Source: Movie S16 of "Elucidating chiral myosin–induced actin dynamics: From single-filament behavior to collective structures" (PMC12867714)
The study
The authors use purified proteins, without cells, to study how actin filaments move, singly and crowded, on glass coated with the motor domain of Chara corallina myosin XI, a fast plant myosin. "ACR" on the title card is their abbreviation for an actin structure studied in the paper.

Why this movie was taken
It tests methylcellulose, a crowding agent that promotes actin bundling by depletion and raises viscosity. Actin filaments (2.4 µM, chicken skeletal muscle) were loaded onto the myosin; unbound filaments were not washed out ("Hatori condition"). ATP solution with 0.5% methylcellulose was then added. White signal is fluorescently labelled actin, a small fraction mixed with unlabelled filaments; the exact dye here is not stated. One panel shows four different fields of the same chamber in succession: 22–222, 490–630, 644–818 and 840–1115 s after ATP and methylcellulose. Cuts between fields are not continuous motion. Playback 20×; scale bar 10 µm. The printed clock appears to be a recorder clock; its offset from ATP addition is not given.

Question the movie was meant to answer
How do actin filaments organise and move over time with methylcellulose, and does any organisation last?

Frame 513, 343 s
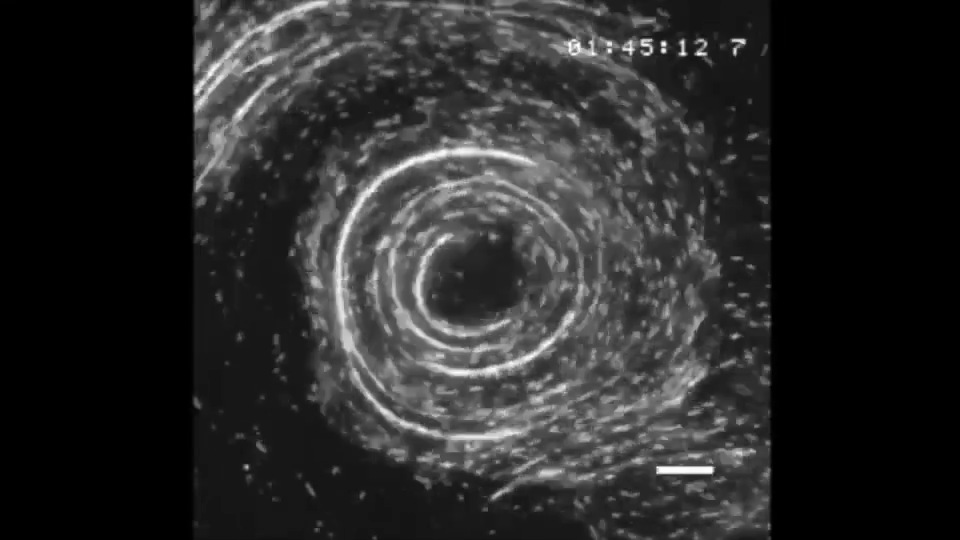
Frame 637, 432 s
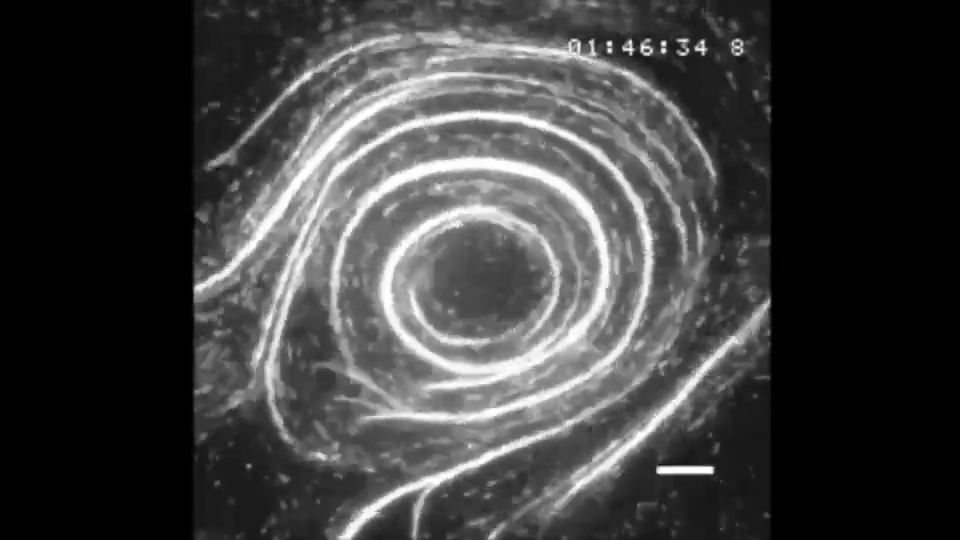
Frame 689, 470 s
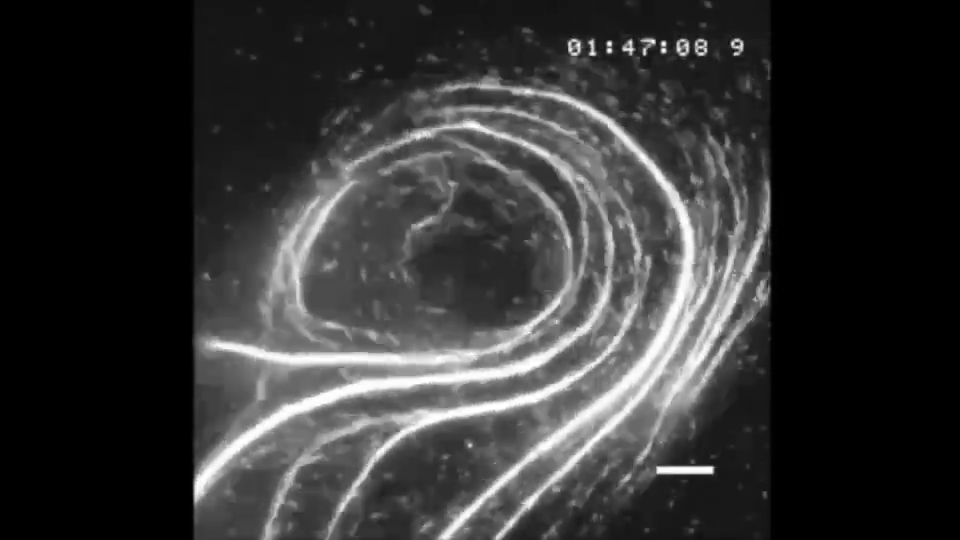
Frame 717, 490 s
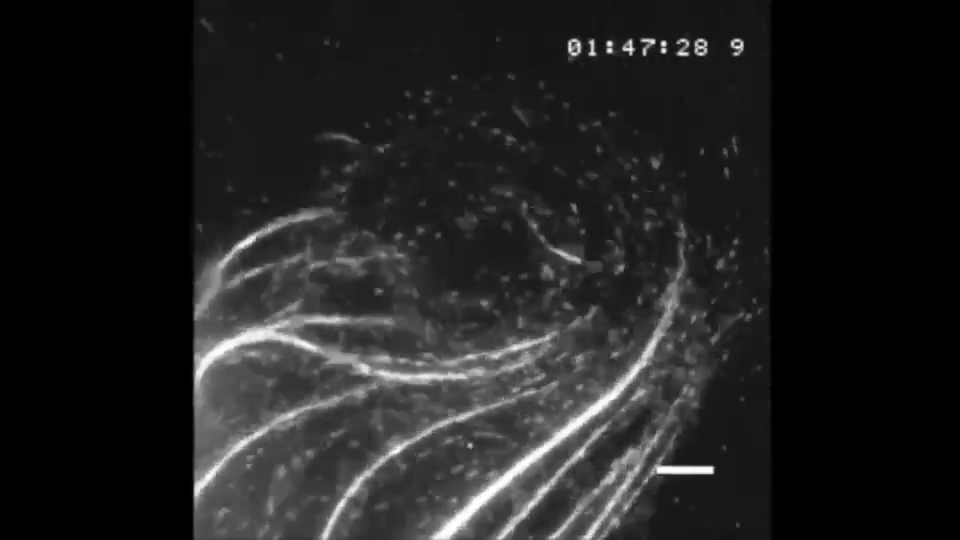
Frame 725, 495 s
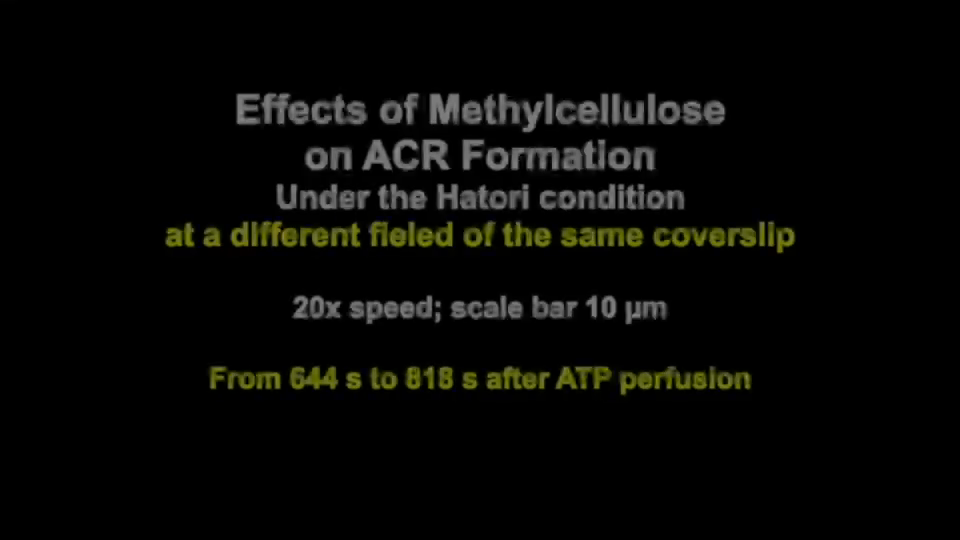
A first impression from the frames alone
One handedness from about 12 µm curls to vortices over 100 µm wide. Seen: all three vortices circulate clockwise as imaged, and an escaped bundle with few neighbours also turns clockwise about 12 µm across. The study's Movie S1 has most isolated filaments curving clockwise on this motor. Inference: a small sideways bias in the motor stroke sets the rotation sense of arrays holding very many filaments, but not their size, because nested layers from about 7 to 70 µm radius turn together. What sets the radius is unexplained. Limits: three vortices in one chamber, with fields chosen by the observer.

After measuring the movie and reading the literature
Giant actin whirlpools all turn clockwise
On a plant myosin that steers single actin filaments clockwise, all three short-lived actin whirlpools filmed in methylcellulose turn clockwise, as the authors report, yet 4 of 17 tiny rings in one field of a companion movie with villin added turn the opposite way.

The deciding test of cause, the same assay on a motor whose filaments do not curve, is not among the movies. What follows establishes the pattern, not its cause.

All 3 of 3 methylcellulose vortices turn clockwise, in one chamber and in fields the observer chose. After removing static bundles, moving texture in the second and fourth fields is clockwise in every annulus with data, to 41 and 63 µm radius. The third field is clockwise mainly at middle radii; its outermost annulus is ambiguous. In the two clean vortices linear speed is about 3 µm/s from inner to outer lanes, so filaments slide along lanes and the vortex is not a turning disc. Isolated filaments in Movie S1 move at 3.3 µm/s, and 104 of 111 tracks bend clockwise, with a radius near 3.5 µm. The outer lanes are thus up to about 18 times straighter, and single-filament curvature alone does not fix vortex size.

The paper already reports this. Its SI text, Fig. S10 (opened) and the Movie S16 legend describe clockwise vortices up to about 100 µm that fall apart within minutes.

Two things speak against strict one-handedness. First, the bundle that escapes the third vortex bends counterclockwise for about 10 s before it curls clockwise, and bundles leaving the second make S-bends; these were read by eye. Second, companion movies. Sampled rings were clockwise in 9 of 9 (S2) and 7 of 7 (S15 at 0.5%); with villin alone 43 were clockwise, none counterclockwise and 34 unresolved. In S17, with villin and methylcellulose, 8 of 8 early rings were clockwise, but 4 of 17 small late rings turned counterclockwise, with constant sign and displacement linear in lag. Their angular harmonics agree in sign, arguing against aliasing, though not in size. In an earlier segment at least three small rings are counterclockwise while a large one is clockwise, so that segment is not mirrored. The SI says the small rings rotate clockwise.

My reading, as inference: the motor bias selects the sense of large circulations, while compact bundles may close either way. The first half is likely; the second rests on one chamber, sampled every 0.5 s. Finer sampling of S17 that reversed those signs would refute it. Ring counts from repeat chambers with villin, methylcellulose, both or neither would test it.

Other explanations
1. Chance sense with chosen fields: three vortices agree by luck 1 time in 4. Against: CW excess in S2, S14, S15 and early S17, though those are smaller rings in other conditions. About 10%.
2. Camera mirror: cannot create one-sidedness, only flip its name. Authors define CW from the objective side; a mirror before the clock overlay is not excluded. Does not affect the bias.
3. Temporal aliasing at 2 s. Against: the same 3 µm/s peak at all radii in fields 2 and 4, and bundle ends followed by eye. About 2%.
4. Perfusion flow or chamber geometry. Against: first field is nematic; scattered rings in other chambers share the sense. About 5%.
5. Methylcellulose or filament twist alone, as the paper says for microtubules. Against: CW rings without methylcellulose (S2, S14). A contribution here is untested. About 8%.

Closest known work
The only paper opened is PMC12867714 (source): same motor, same movie, same CW claim for filaments, rings and ~100 µm vortices. Left beyond it: near-constant speed across radius in two vortices, CCW bundle bends, and CCW small rings in S17.
Seen only as search abstracts, not opened: PMC10709145 (FtsZ active filaments, chiral assemblies; same idea, different polymer); PMC5979038 (FtsZ chiral vortices on bilayers; no motor carpet); PMC10646037 (Drosophila myosin IC turns gliding actin about its axis; no collective vortices).
Cited by the source, not opened: unbiased fascin-actin rings and dynein-microtubule vortices; kinesin-microtubule rings in methylcellulose turning CCW.

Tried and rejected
Polar correlation without temporal high-pass: dominated by static bundles, zero peak. Block PIV for streamline curvature: displacements stuck near the minimum (about 0.5 µm/s), few coherent vectors; its counts (field 2 collapse 16 CW, 18 CCW; steady 21 and 0) are not used. Automatic ring detection picked up debris in S17; rings were re-centred by hand and several stay undetermined. One of five 'CCW' detections in late S17 was a passing bundle, excluded; one of the 13 CW late rings has weak harmonics, 20, 2 and 5 degrees per frame. Not tested: isolated filaments in methylcellulose (2 s spacing too coarse), and any achiral motor (no movie).

